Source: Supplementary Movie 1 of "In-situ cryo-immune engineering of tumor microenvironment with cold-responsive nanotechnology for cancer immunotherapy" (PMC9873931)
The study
The authors combine freezing (cryosurgery) with cold-responsive nanoparticles carrying the drug irinotecan and an siRNA against PD-L1, and test effects on mouse breast cancer cells and on immune cells.

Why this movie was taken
It is part of the in vitro tests of T cell function. Ovalbumin-expressing mouse breast cancer cells (EO771-OVA), labelled with CellTracker Green CMFDA (green, a cytoplasmic dye), are in a dish at 37 °C. CD8+ T cells from OT-I mice, which recognise ovalbumin, are added. They had been activated by bone marrow dendritic cells co-cultured with EO771-OVA cells given nanoparticles plus cold (-20 °C, 10 min). No label is described for the T cells. Green is overlaid on transmitted light in a single panel (Zeiss LSM 710). Some red signal appears; its meaning is not stated for the movie (propidium iodide is mentioned only for flow cytometry afterwards). The printed clock runs 00:00 to 03:47, apparently hours:minutes, about 1 min per distinct frame. No scale bar is given.

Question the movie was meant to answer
How do the added T cells and the green-labelled tumour cells behave together over about 4 h?

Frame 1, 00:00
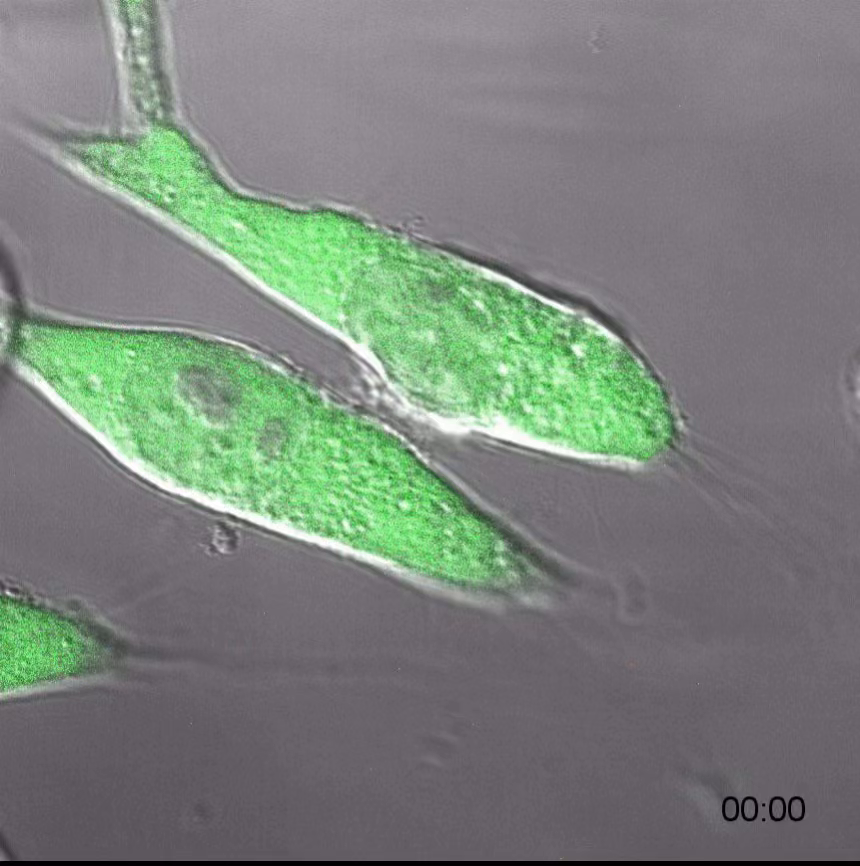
The tumour cells are alive, spread and intact, and no T cell can be identified with confidence among them yet. These EO771-OVA cells should display an ovalbumin peptide on MHC class I (H-2Kb), the complex that the OT-I T cell receptor recognises. From other work, an activated CD8+ T cell that finds this complex stops crawling, forms a synapse and releases perforin and granzymes, or engages Fas, driving the target into apoptosis. The movie probes whether T cells primed by dendritic cells exposed to cold- and nanoparticle-treated tumour cells can find and kill such targets.

CMFDA becomes trapped once cellular esterases and thiols have processed it, so its even retention through the cytoplasm shows that the plasma membranes still hold. Two elongated cells lie side by side, nearly touching midway, with part of a third nearby. Each of the two has a large nucleus, and the darker spots in the lower one are probably nucleoli that take up little dye. Tapered ends and fine fibres running onto the dish indicate firm adhesion, with no blebbing or rounding. The unlabelled curved edges at the margins of the view could be T cells or rounded tumour cells; the small granular clumps on the tumour cell surfaces look more like debris.

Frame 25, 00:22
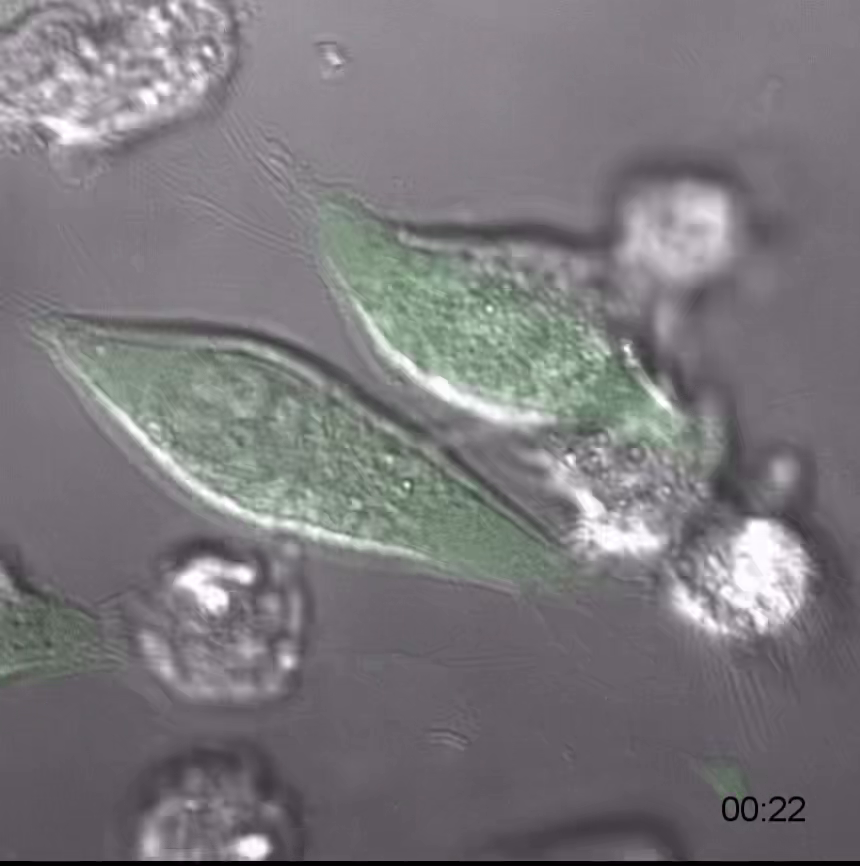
The unlabelled round cells, probably the added CD8+ T cells, are now searching the tumour cells, and contacts are turning over within minutes. A ruffling one reaches the lower tumour cell's tip by 00:02–00:03 and is gone by 00:07. Another touches the upper cell's shortened end at 00:05, a pair sits there at 00:07, and unlabelled cells remain along that flank through 00:22, when others crowd its lower end. From other work, brief touches suit scanning for peptide–MHC, while lingering suits T cell receptor engagement; no synapse or granule release can be seen here, and dendritic cells carried over from priming are possible. The rounded edge first seen at the lower cell's left tip was probably one of these cells.

The upper tumour cell pulls in its upper end by 00:04, before any visible contact there, leaving retraction fibres. From about 00:19 it draws that end out again along the same fibres, so ordinary protrusion and retraction explain this better than injury. CMFDA dims together in all three tumour cells, to less than a third of its starting brightness by 00:22, whether or not they are visibly crowded, so bleaching or focus drift is likelier than leakage. None has blebbed or rounded up, so there is no clear killing yet.

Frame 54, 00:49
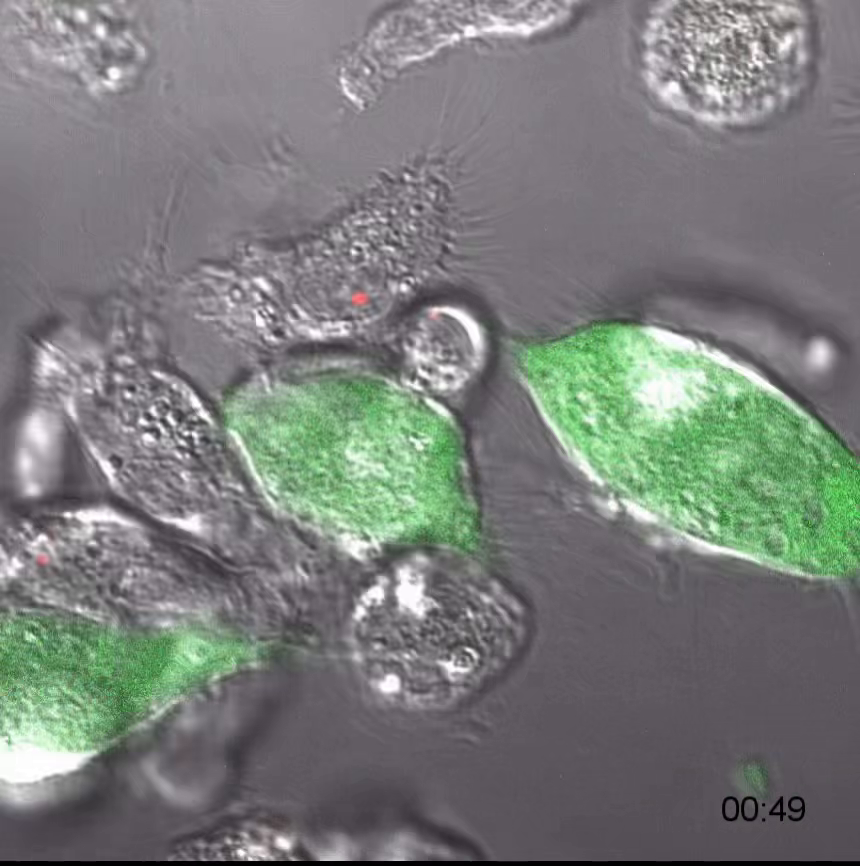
The lower tumour cell is losing its spread shape under persistent crowding, yet it is not visibly dying. Its lower end pulls in by 00:35, leaving retraction fibres as an unlabelled cell presses along that flank. Its other end shortens after 00:40, and by 00:49 it is compact and hemmed in on several sides. Its neighbour, now less crowded, keeps its spindle shape. Local adhesion loss is probable, through pushing, ordinary motility or early T cell attack, but without blebs none is favoured.

CMFDA returns brightly in all three tumour cells after a refocus, so the earlier dimming was mostly optical and their membranes still hold the dye.

I was too quick to call the unlabelled cells T cells: many are large, granular and spread with retraction fibres, more like carried-over dendritic cells, while the small round cell touching the compact tumour cell better fits a lymphocyte. Red specks mark unlabelled cells only, too small for the nuclear staining expected of a dead cell.

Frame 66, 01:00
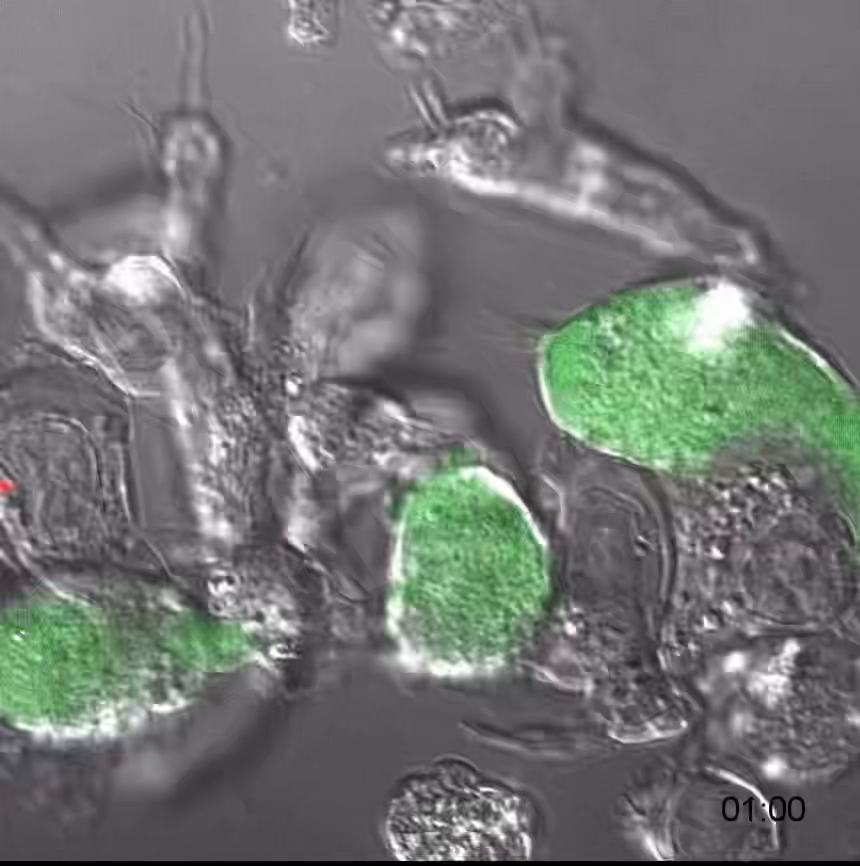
The middle tumour cell, the one already compact, now loses most of its hold on the dish. Between 00:49 and 00:51 it pulls in its remaining corners and becomes a ball ringed by unlabelled cells, and it is still only a short, upright oval at 01:00. Such fast collapse suggests that adhesions released and cortical actomyosin contracted, probably through crowding or early cytotoxic attack. Mitotic rounding is usually slower, but I cannot exclude it. The cell keeps CMFDA and shows no clear blebs, so its membrane still holds and death is not established. Its very small labelled area at 00:51 partly recovers by 00:53, so overlap or focus explains that better than lost volume.

The small round cell touching it at 00:49 cannot be followed, so no lasting synapse is shown. Unlabelled cells keep reshaping within minutes, as crawling T cell blasts or dendritic cells can. They cross the left tumour cell, hiding part of its dye without severing it, and press under the upper cell, which now bends around them with a blunter tip.

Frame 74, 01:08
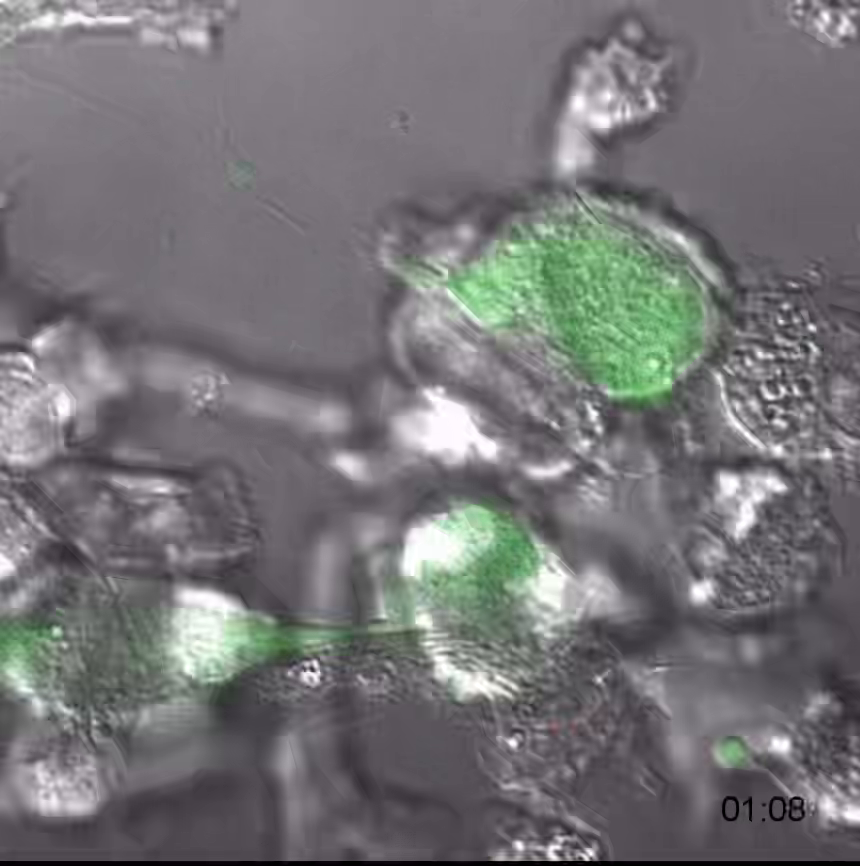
The upper tumour cell now gives up its stretched shape too. Between 01:01 and 01:03 it reels in its long end, probably by releasing adhesions and contracting actomyosin, and by 01:08 it is compact, with a drawn-out tip and thin trailing fibres. Unlabelled cells wedge along its flank from about 01:03 onward; the contact fits T cell engagement or simple crowding, and no synapse is resolved.

The middle tumour cell lengthens at 01:04–01:05, then shortens again. That reversal suggests a living, contractile cell and weakens both mitotic rounding and terminal collapse as readings of its earlier compaction. Its patchy CMFDA at 01:08 probably reflects overlapping cells and focus.

The left tumour cell draws out a CMFDA-filled strand along fibres already present at 01:01, reaching its neighbour by 01:08; contact is plausible, fusion unproven. A small labelled sphere lies away from them by 01:07, but it is probably not newly shed. A labelled fragment has lain near that spot since the first minutes, and an unlabelled cell's edge sweeps past it between 01:04 and 01:07, probably shifting or reshaping it. It is therefore not evidence of apoptosis, and nothing here yet shows killing.

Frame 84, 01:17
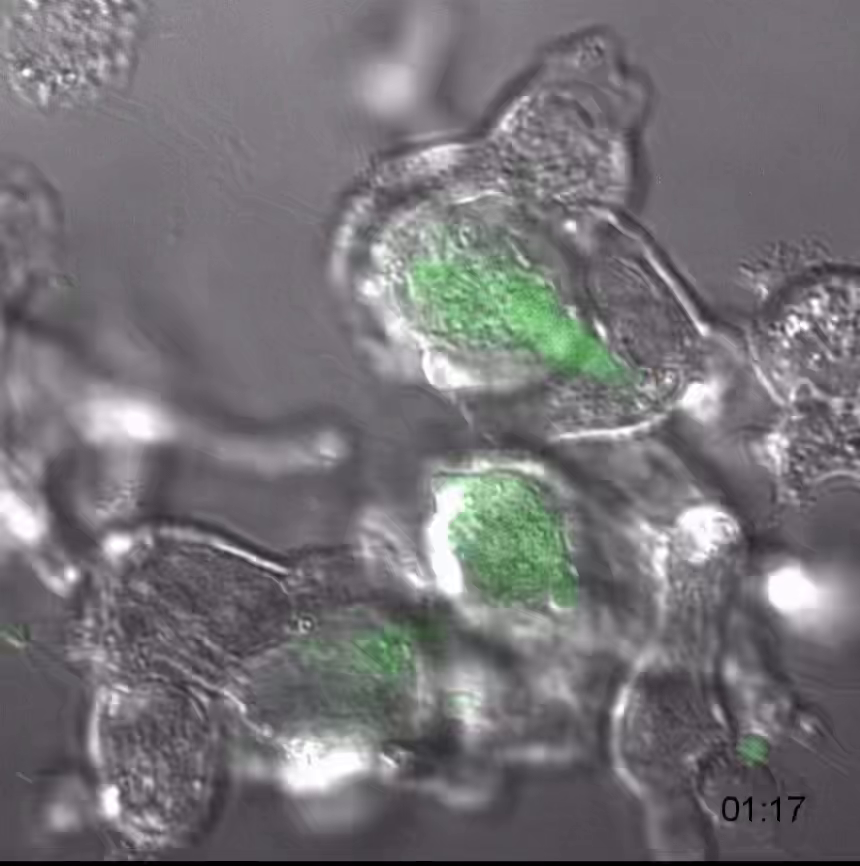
Unlabelled cells now close around the upper tumour cell: one arches over a flank at 01:12, others join by 01:14, and by 01:17 they nearly surround it. Its CMFDA-filled body narrows to a taper opposite its earlier tip, probably squeezed or actively repolarising. Such broad wrapping suits dendritic cells or clustered T cell blasts, but overlap could mimic it. No granule release or engulfment is visible.

The left tumour cell also loses its stretch. Its strand still runs toward the middle cell at 01:10 and thins as an unlabelled cell crowds its tip at 01:14–01:15. By 01:17 the strand is gone and the far end has pulled in, leaving a short body beside that neighbour. This weakens the fusion idea. Its dimness could reflect overlap or focus, though leakage cannot be excluded.

The middle cell extends a short knob at 01:10, then withdraws it, and keeps its CMFDA. It looks contractile, with no sustained blebbing, so killing remains unproven.

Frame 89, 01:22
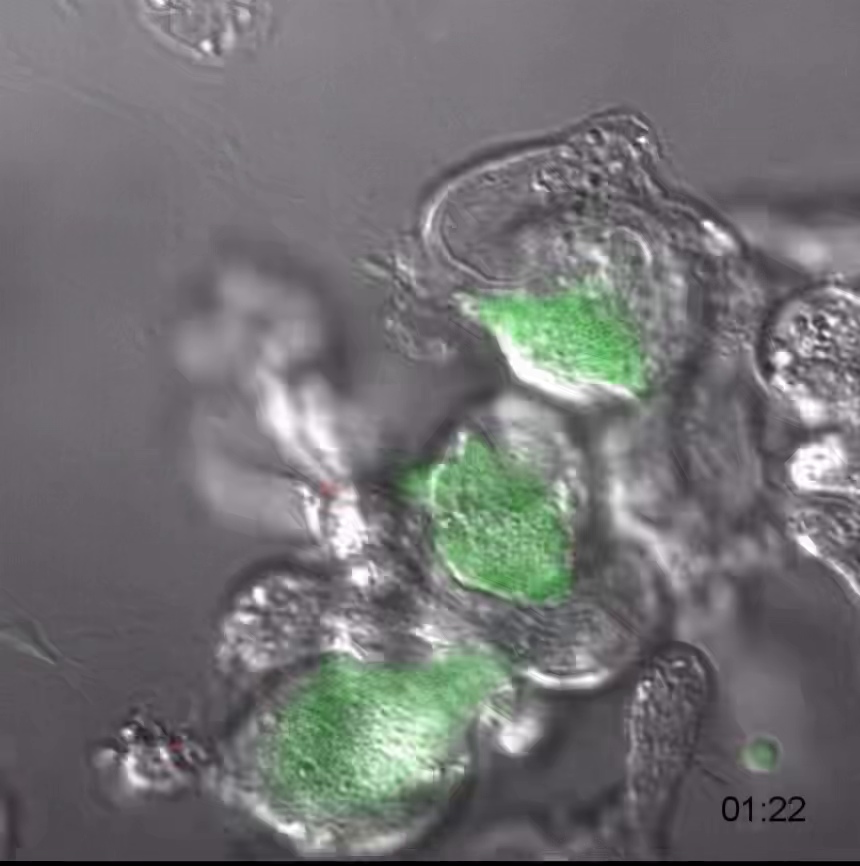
The middle tumour cell now blebs, the first clear blebbing in the movie. Smooth at 01:18, it carries rounded, CMFDA-filled lobes at 01:19, one prominent lobe toward the left at 01:20 and a new dome at its top at 01:21; by 01:22 most have shrunk back, leaving a small side protrusion. Such blebs probably form where actomyosin pressure pushes membrane off the cortex, and retract as actin reassembles beneath it. They fit early caspase-driven apoptosis after T cell attack, but a living cell that is poorly attached or squeezed can bleb too. Its retained dye argues against gross rupture, so death is still unproven.

The left tumour cell is bright again as a broad, rounded body and extends a blunt process beneath the middle cell by 01:22. My leakage concern at 01:17 therefore looks wrong; overlap or focus explains that dimness.

A large unlabelled cell stays arched over the upper tumour cell, whose labelled profile shortens from a two-tipped spindle to a wedge, through compression, contraction or overlap.

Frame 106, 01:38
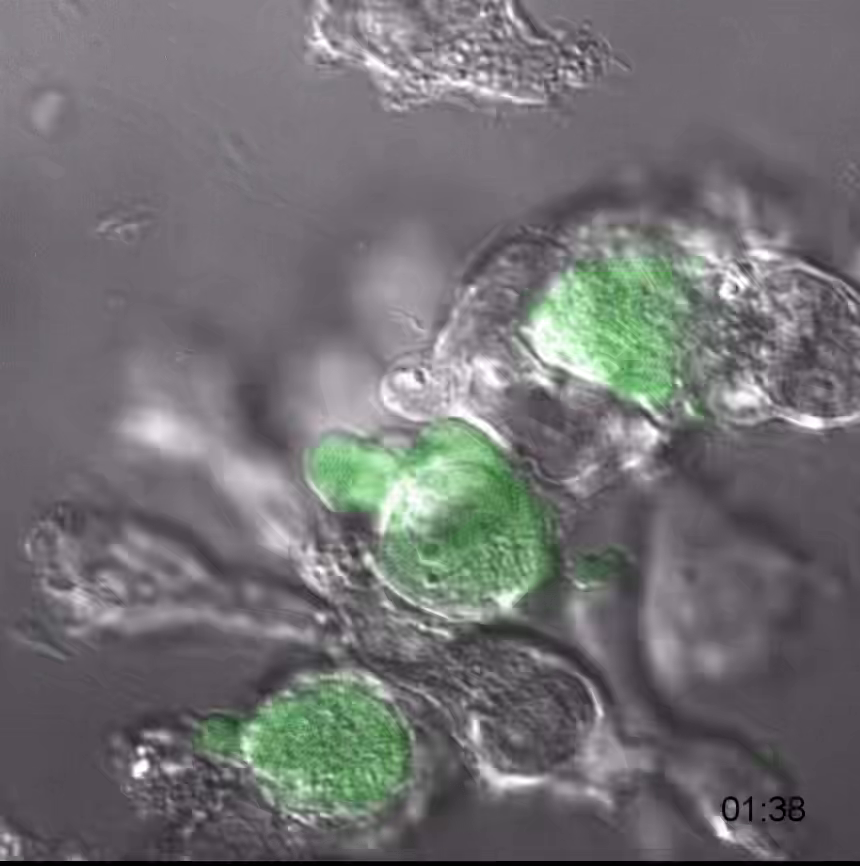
The middle tumour cell now blebs persistently, which makes apoptosis the leading explanation, though still unproven. Between 01:24 and 01:38 it carries CMFDA-filled lobes at every sampled time, and they shift around its surface: a pair at the top by 01:27, large side domes at 01:29, a drawn-out lobe at 01:32, a bulb at the opposite end at 01:35. Blebbing continues as its unlabelled neighbours change, so simple squeezing fits less well. In apoptosis elsewhere, caspase-3 cleaves ROCK1, and the resulting actomyosin contraction drives such blebs. By 01:38 a small labelled piece lies near the 01:35 bulb's site, possibly shed, but a link outside the focal plane could remain. Retained dye argues against lysis.

The left tumour cell rounds up by 01:32 and has a side bleb by 01:38, perhaps starting the same course. The upper cell, still hemmed in, changes shape without clear blebs.

Unlabelled cells touch all three, but no lethal synapse is resolved. Single red spots inside two of them look too small for nuclear staining.

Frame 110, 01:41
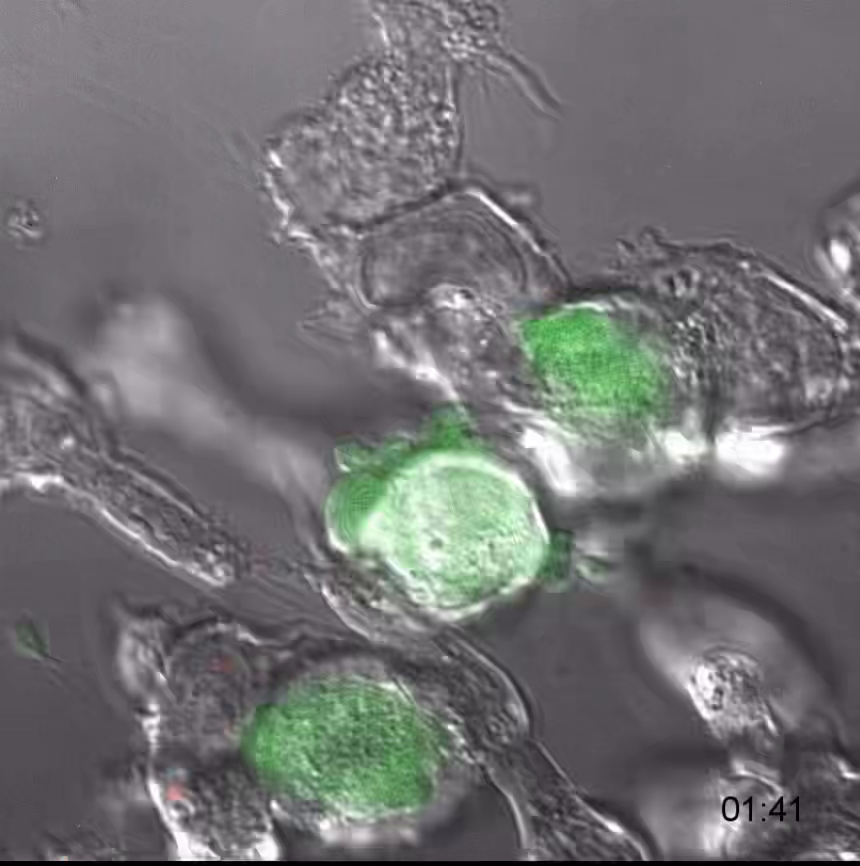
The middle tumour cell keeps blebbing, but now on a finer scale. Its large left lobe persists to 01:39, then by 01:40 clusters of small CMFDA-filled blebs stud two sides, and by 01:41 fewer remain around a rounder body. Repeated bleb turnover fits continuing actomyosin contraction beneath a weakened cortex, so apoptosis stays the leading reading. The cell still holds dye, arguing against lysis. The piece I thought possibly shed at 01:38 is no longer separate at 01:39, when attached blebs occupy that side; it was probably still linked.

The left tumour cell loses its side bleb by 01:39, puts out another at the opposite end at 01:40 and withdraws it by 01:41. One or two transient blebs could be reversible stress or early apoptosis.

A granular unlabelled cell extends down to the group around the upper tumour cell and adjoins it by 01:41. This could be chemotactic recruitment or chance crawling. The tumour cell's labelled profile shrinks, through overlap, focus or contraction; no lethal synapse is resolved.

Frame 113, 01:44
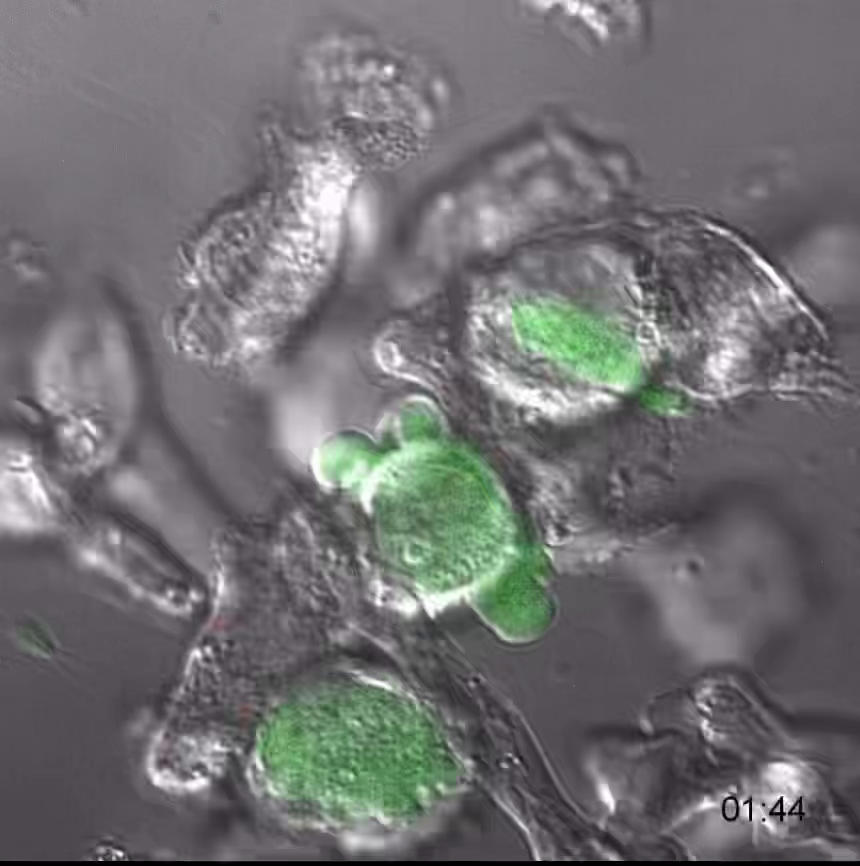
The middle tumour cell is still driving and reversing blebs within about a minute, so its cortex remains contractile. Its left lobe swells at 01:42 and is replaced by small peripheral blebs at 01:43. By 01:44 it has two rounded lobes on one side and a larger one opposite, all filled with CMFDA, beside a smaller-looking body. Pressurised cytoplasm has probably flowed into them where membrane left the cortex. Apoptosis still leads, but retained dye argues against lysis and commitment to death is unproven.

The left tumour cell raises a bleb at 01:42 and loses it by 01:43; such repetition makes sustained stress or early apoptosis more plausible.

The upper cell shows a small labelled knob at 01:43, larger by 01:44, either a first bleb or a squeezed-out process. Its labelled profile narrows within a rounded, unlabelled surround; wrapping, overlap or focus could explain this, and engulfment is not shown.

The granular cell that joined this group at 01:41 has separated by 01:44, which favours transient contact over stable recruitment.

